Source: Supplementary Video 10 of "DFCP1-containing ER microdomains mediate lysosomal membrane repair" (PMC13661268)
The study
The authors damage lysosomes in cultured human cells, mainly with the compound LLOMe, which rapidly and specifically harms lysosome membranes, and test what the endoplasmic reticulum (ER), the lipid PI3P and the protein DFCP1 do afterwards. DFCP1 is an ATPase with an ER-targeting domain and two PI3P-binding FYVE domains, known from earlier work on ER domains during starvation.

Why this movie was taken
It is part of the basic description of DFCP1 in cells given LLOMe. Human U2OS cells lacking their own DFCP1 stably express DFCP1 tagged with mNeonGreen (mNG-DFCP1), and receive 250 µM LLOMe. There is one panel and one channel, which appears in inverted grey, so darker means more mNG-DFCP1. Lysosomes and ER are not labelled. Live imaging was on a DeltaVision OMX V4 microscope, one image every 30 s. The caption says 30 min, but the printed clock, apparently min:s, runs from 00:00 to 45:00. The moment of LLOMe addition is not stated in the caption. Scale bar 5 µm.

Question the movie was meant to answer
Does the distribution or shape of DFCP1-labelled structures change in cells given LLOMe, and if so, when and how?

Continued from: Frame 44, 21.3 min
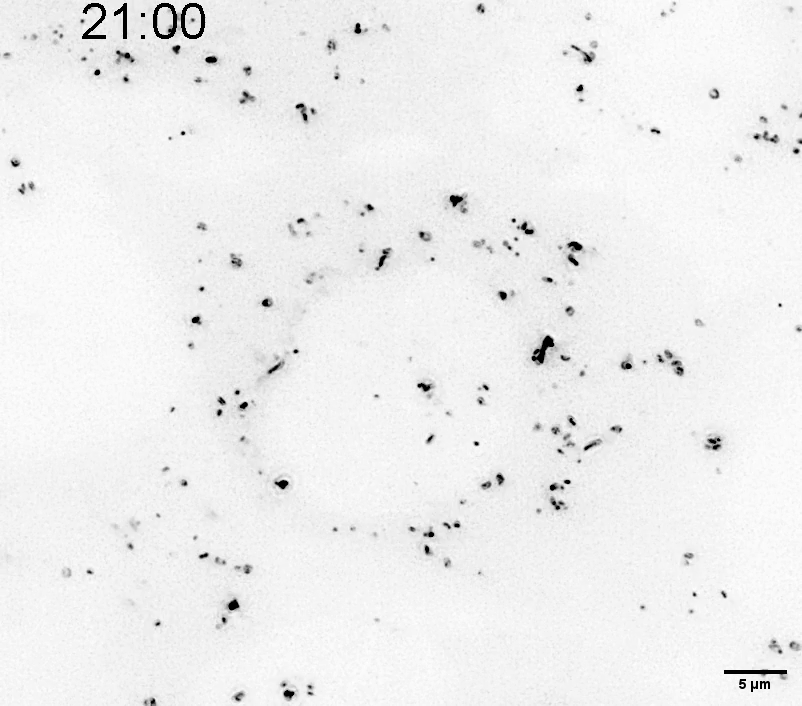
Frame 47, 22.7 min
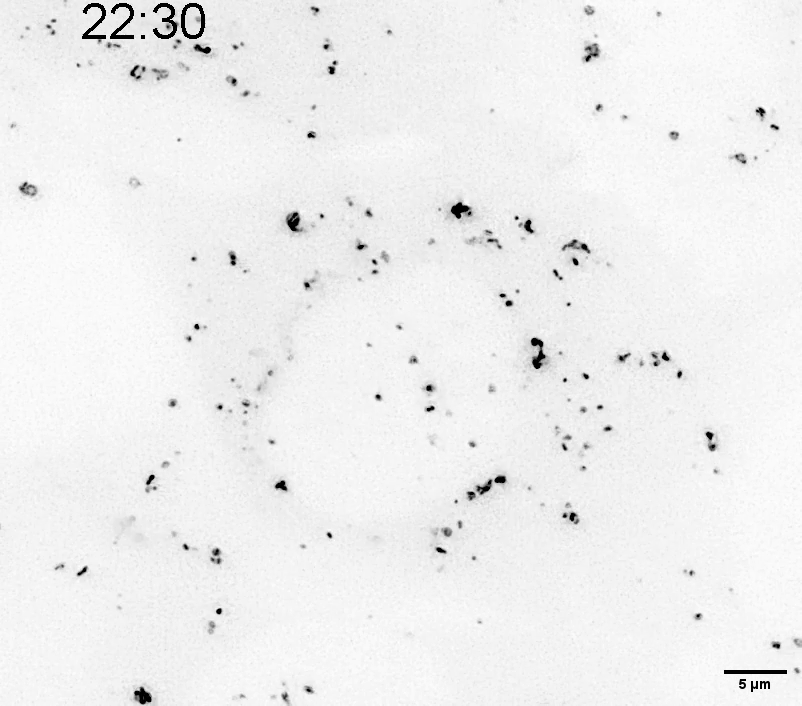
DFCP1 keeps building on some membranes while leaving or breaking up on others. The separated rod to the right of the nucleus pales by 21:30 and is gone by 22:00, so its fission can no longer be tested. The shortened strand on the opposite side fades too. DFCP1 release, perhaps through PI3P loss, or movement out of focus could explain either.

At the upper nuclear edge, the short rod becomes several dots by 21:30, which briefly bunch and then spread apart. A tubule fragmenting would look like this, but so would a row of vesicles loosening.

At the lower right nuclear edge, two modest sites become a dense, many-armed cluster at 22:00, then a beaded strand about 3 µm long at 22:30. Grouping can therefore precede elongation, probably as the cytoskeleton pulls linked membranes into line. Above left of the nucleus, a pale ring fills in steadily into a dense, banded mass over 90 s, supporting continued local recruitment. The dumbbell opens into a hook, then narrows at its middle without dividing.

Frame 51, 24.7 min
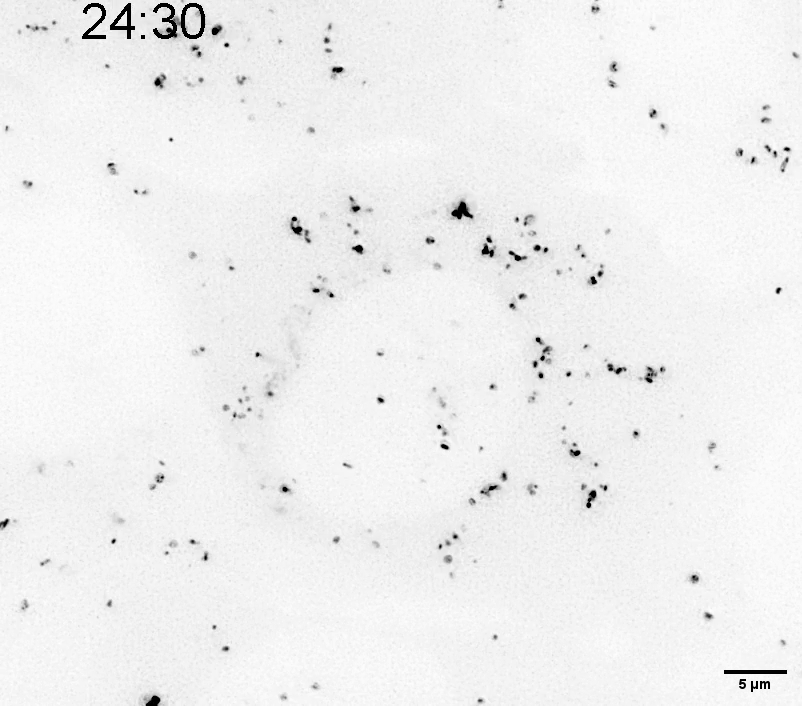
Large DFCP1 assemblies are now coming apart into small sites, and breakup outpaces grouping around this nucleus. The dumbbell at the right nuclear edge bends into an S at 23:00 and compacts by 23:30, with dots appearing just below it. It shrinks at 24:00, then resolves into about half a dozen dots and small rings spread over 3–4 µm by 24:30. Because the dots emerge beside a shrinking mass, fragmentation or unbundling fits this case better than simple DFCP1 release or focal drift. A membrane cut into pieces and separate vesicles letting go of one another would look alike here.

Across the field, however, DFCP1 is also being lost: the summed signal on sites is about a third below its 18:00–19:00 peak while their number has not grown. Release after the peak of recruitment would do this, with bleaching and focus contributing.

The beaded strand at the lower right nuclear edge also divides, one rounded piece moving off by 23:00. The rest briefly extends a thin tail at 23:30, which is lost by 24:00. The arc and the banded mass above the nucleus loosen into dots too. Breakup is not universal: the star-shaped mass above the nucleus stays dense, and a cluster farther out enlarges by 24:00 and then lengthens.

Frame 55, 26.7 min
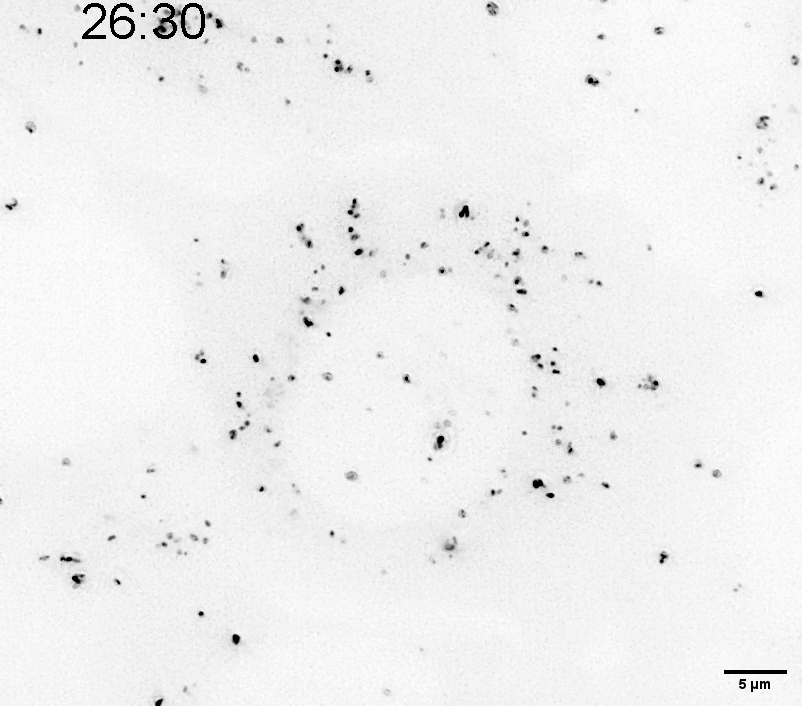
DFCP1 now sits mostly on small separate sites, and less of it is on membranes than at the peak. By 25:00 the elongated site at the lower right nuclear edge has resolved into spaced dots and a small ring, and the dense cluster beyond it has separated into several pieces. The star-shaped mass above the nucleus, which had resisted, shrinks gradually to a two-lobed remnant. The field still holds about 150 sites, as it did at 20:00, while the largest assembly has fallen from over 4 µm² to under 2 µm² and the summed signal is about 35% below its peak. Dispersal alone should raise the count and keep the signal, so breakup and partial DFCP1 release probably run together. Bleaching adds to the apparent loss, and scission remains unproven.

Compaction continues locally. To the right of the nucleus, a short row draws into a thick arc at 25:00, then a compact dot by 26:30. Dots over the nucleus gather into one dense site.

Another site over the nucleus shows a dense dot on one side of a pale rim at 25:30–26:00, then only a pale ring. DFCP1 probably occupies a patch on a rounded organelle and then spreads or leaves, though rotation or focal movement could look similar.

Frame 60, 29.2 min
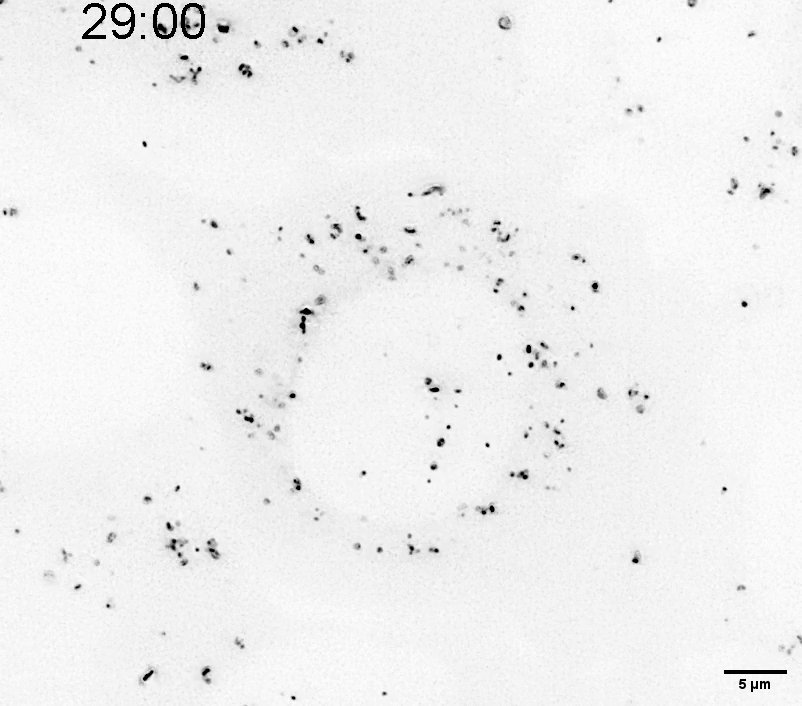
DFCP1 sites stay small and mostly separate, but elongated DFCP1-coated membranes still form and can travel. A short rod above left of the nucleus at 27:00 apparently becomes a curved piece, then a beaded strand about 2.5 µm long by 28:00. It moves across the top of the nucleus, covering about 12 µm between 27:30 and 29:00 if it is one structure, with a fastest step of nearly 6 µm in 30 s (0.2 µm/s), and is tapered by 29:00. Such directed travel suggests motor transport along microtubules. Farther out, a cluster opens into several roughly parallel strands at 28:30, then returns to short pieces and dots by 29:00, so elongation can be brief.

Compaction and dispersal continue side by side: sites at the upper left nuclear edge join into a dense column, while the two-lobed remnant above the nucleus fades into faint dots.

Many sharp dots appear over the nucleus at 27:30 as a pale ring there becomes compact, probably a focal change rather than recruitment. That weakens my earlier reading of a pale rim as a partly coated organelle.

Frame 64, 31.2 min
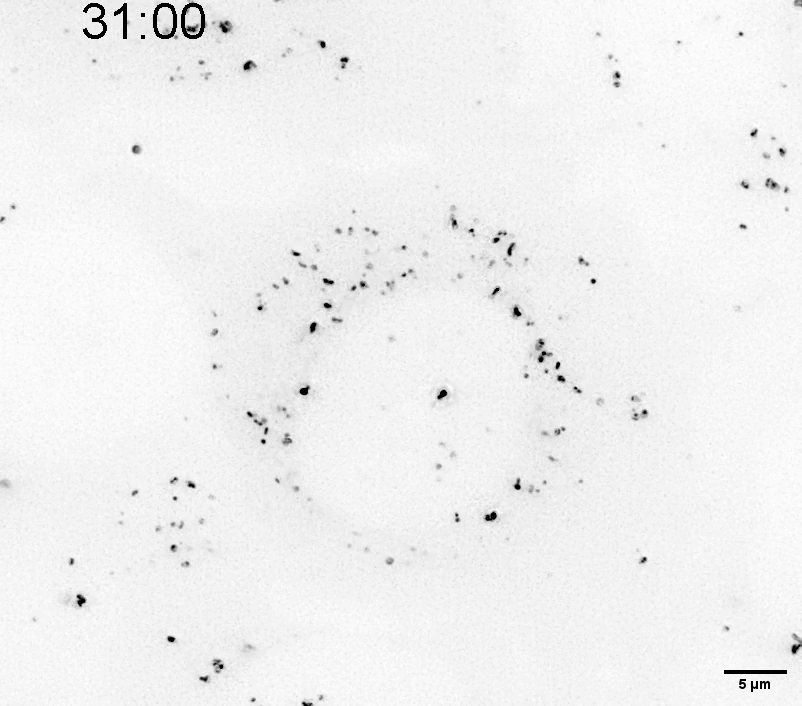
DFCP1 remains on many small, separate membrane sites, and the elongated forms among them are short-lived. Between 29:00 and 31:00 the summed signal on sites drops by about a quarter. That is quicker than bleaching should allow, so DFCP1 may be leaving, but dots over the nucleus blur and fade over the same minutes and part of the drop is probably focus.

The travelling strand above the nucleus is a compact rod of about 1.5 µm at 29:30. By 30:00 it is shorter with a few dots beside it, and it is a pale granular group by 30:30. Breakup, DFCP1 loss or tilting out of focus could each explain that. At the left nuclear edge, a dot lengthens to about 1 µm at 30:30, then rounds up by 31:00, so stretching can reverse without visible division.

Over the nucleus, neighbouring dots draw into one dense site that persists with a short tail, while the row below it pales. Selective retention of DFCP1 is possible, but the row's fading probably reflects focus, as its earlier sharpening did. The dense column at the upper left edge opens into a ring and dots. Near the right edge, sites line up in a chain leading outward, probably along a microtubule or ER strand, although neither is labelled.

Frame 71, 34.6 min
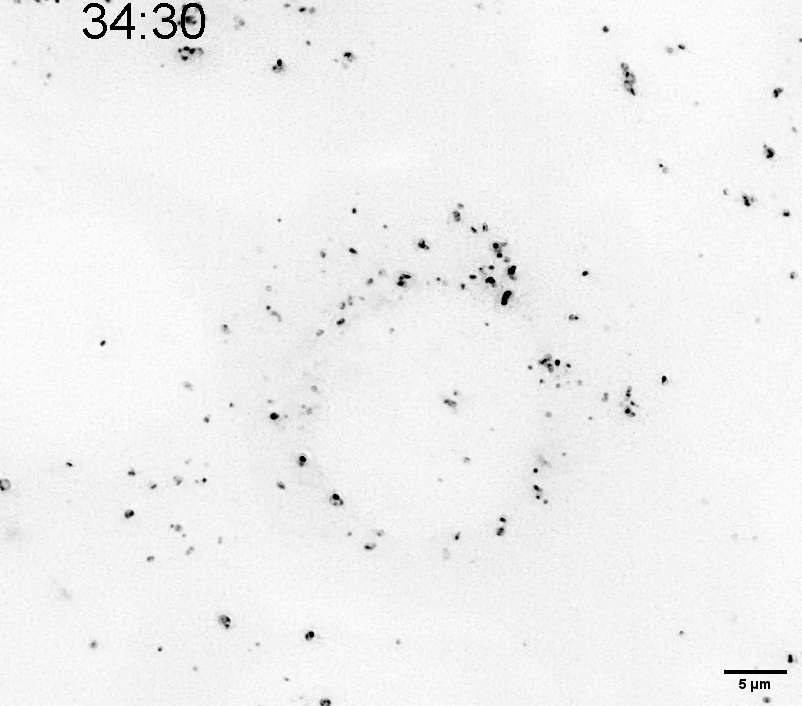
DFCP1 continues to cycle between dense groups and small separate sites, with no cell-wide gain or loss. The clearest separation is at the lower left nuclear edge: sites there compact by 32:30 and form a dense row at 33:30, then two dense pieces lie about 2.5 µm apart at 34:00 and 4 µm apart at 34:30. With no visible strand between them, they were probably pulled apart by motors. Neighbouring vesicles letting go of one another would look the same as membrane scission.

At the upper right nuclear edge, DFCP1 sites instead gather and darken. A short bent rod at 32:30 is a dense pair at 33:30, a compact mass at 34:00 and a rod again at 34:30, so its shape change is reversible. Accumulation there probably combines grouping with recruitment.

The dense site over the nucleus steadily shrinks into a few pale dots, so the retention I suggested was temporary. The outward chain also draws back into a cluster by 32:00, so any alignment was brief.

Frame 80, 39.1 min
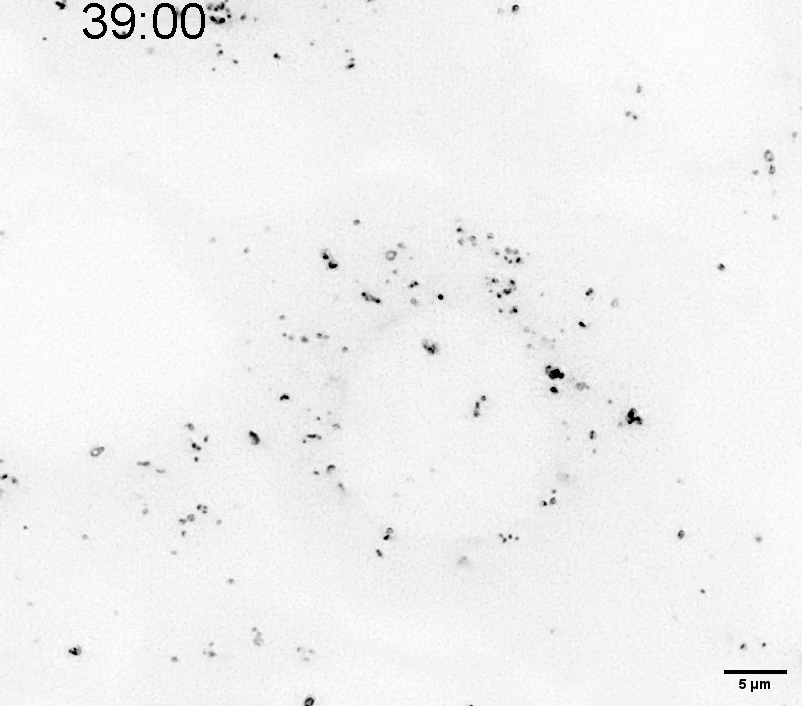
DFCP1-coated membranes keep stretching, regrouping and dispersing, and two places show that elongation is reversible. Over the nucleus, the pale dots become a beaded strand about 3 µm long at 35:30, bunch together at 36:00, form a broken line about 5 µm long at 36:30, and are compact again by 37:30. This fits linked membranes being pulled and relaxing better than one-way fission, though separate vesicles on a shared track could do the same.

At the right nuclear edge, two loose groups become joined by a row of sites roughly 7 µm long at 35:30–36:00. By 38:30 the middle has paled and a dense mass sits at each end. The sites were probably drawn to the two ends, although DFCP1 loss between them and fresh recruitment at the ends could contribute. An outward row existed here earlier, so calling its alignment merely brief missed that the same path, perhaps a microtubule or ER strand, may be reused.

At the upper right edge, the dense rod curls into a hook, compacts, then gives way to small dots and rings.

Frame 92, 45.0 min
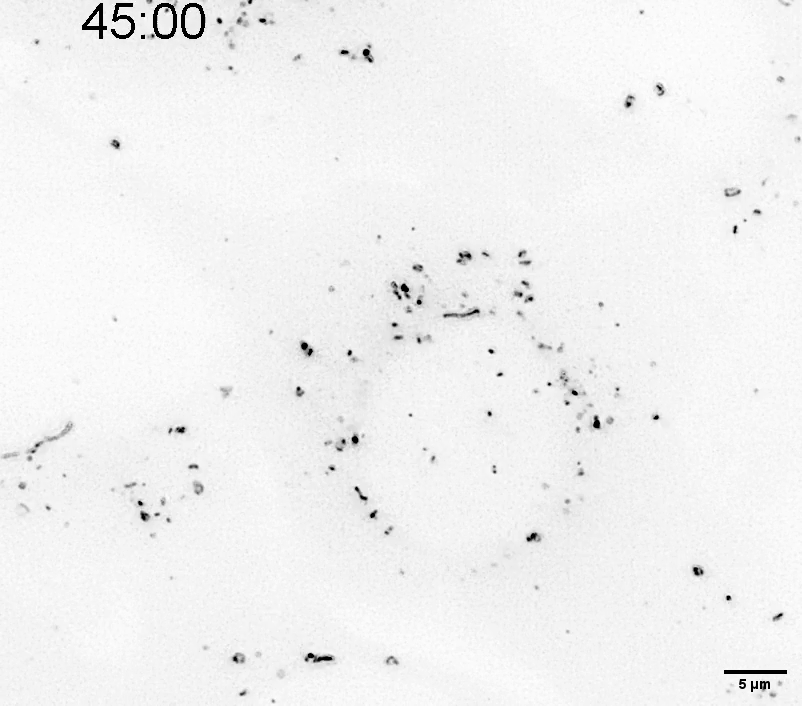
About 39 min after the LLOMe card, if the clock tracks real time, DFCP1 is still on membranes, and it now marks the longest tubule-like structure seen so far. At the left edge of the field, in what may be a neighbouring cell, only a short stub is visible at 42:00. Its tip then advances inward, to about 3.5 µm from the edge at 42:30 and 7.5 µm at 43:00, roughly 0.13 µm/s, which suits motor-driven growth or sliding along a microtubule. The strand reaches over 8 µm by 44:00, then its tip draws back and it becomes wavy and partly broken, with dense spots, by 45:00. Part of its course has a pale interior between two labelled edges. Its continuous form suggests a tubule of ER or damaged lysosome, and its persistence weakens my view that elongated forms are short-lived. How much lies beyond the field is unknown.

At the upper nuclear edge, a short piece at 43:00 becomes a streak at 44:00 and an even strand about 3 µm long at 45:00, probably through pulling or alignment of nearby sites.

Breakup continues alongside. The dense mass at the right nuclear edge stretches into a row by 41:00–43:00, then separates into small dots. DFCP1 membranes thus remain dynamic to the end, with scission still unproven.

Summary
DFCP1 can bind ER and, through its FYVE domains, PI3P, so it can move from a dispersed pool onto membranes where both are available. Before LLOMe (00:00–05:30), mNG-DFCP1 was mostly diffuse, with a weak perinuclear tangle and scattered dots or rings. LLOMe was added between 05:30 and 06:00, as the card shows. Small dots grew in number by 07:00; from 08:30–09:00 DFCP1 loaded strongly onto sites, and clusters and short arcs filled the field by 11:30. Summed membrane signal peaked at about 18:00–19:00, roughly ten times its starting level, while the haze about halved, faster than its slow fading before LLOMe, consistent with recruitment. From 13:30 the sites grouped, reshaped and gained or lost DFCP1 without synchrony. From 18:00 some were drawn into rods and strands, one apparently separating by 20:00. Around 23:00–27:00 many large assemblies resolved into small sites, and by 31:00 the signal was about half its peak; release probably contributes, with bleaching and focus. Stretching, regrouping and dispersal continued to 45:00, when DFCP1 remained on membranes, including strands. The probable setting is ER touching injured lysosomes, with cytoskeletal pulling, but none of these is labelled.

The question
The movie answers clearly that distribution changes after LLOMe: compare 00:00 with 11:30 and 18:00. Dots increase within about a minute and a half of addition, though focus may add to that, and the strong rise starts after about three minutes, peaks after about 12–13 min and then partly reverses. Shape also changes, from dots and rings to clusters and arcs, then rods and strands from 18:00 (20:00, 45:00), with smaller separate sites common by 26:30. How this happens is answered only partly. Recruitment, grouping, pulling and breakup all fit, but focus, vesicle alignment and 30 s sampling leave scission unproven. This movie has no control panel. In companion recordings of the same kind of cell, LLOMe again gives a rise that peaks about ten minutes later and fades, whereas cells given only the TRPML1 blocker ML-SI3 show no rise, and LLOMe with the VPS34 inhibitor SAR405 gives almost none. The response is therefore attributable to LLOMe and depends on VPS34, which makes PI3P. This movie itself cannot identify the membranes, show PI3P dependence or test ATPase function.

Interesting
First, some elongated structures show two labelled edges with a paler interior (20:30–21:00, and the long tubule at 43:00–45:00, whose tip advanced about 4 µm in 30 s). DFCP1 may outline an elongated compartment, such as a tubulating lysosome, or line ER alongside one. In a companion recording, DFCP1 spreads within about two minutes from a bar into a ring at a LAMP1-positive organelle, so arcs and rings here may be stages of such wrapping. Confidence is moderate for the hollow form, low for the identity of the tubules. Super-resolution imaging with LAMP1 and ER markers, or correlative electron microscopy, would test this.

Second, stretching often reverses, and rows reappear along a similar outward path at the right nuclear edge (about 31:00 and 35:30). Membranes may stay linked under motor tension. Confidence is moderate for reversal, low for a shared track. Faster volumetric imaging with labelled microtubules, plus nocodazole or dynein inhibition, would test it.

Third, neighbouring sites gain and lose DFCP1 independently, as at 16:00–17:00. Each contact may turn PI3P over separately, perhaps as lysosomes repair. Confidence is low because focus can mimic this. A PI3P probe and galectin-3 imaged in volumes, with VPS34 inhibition added mid-response, would test it.

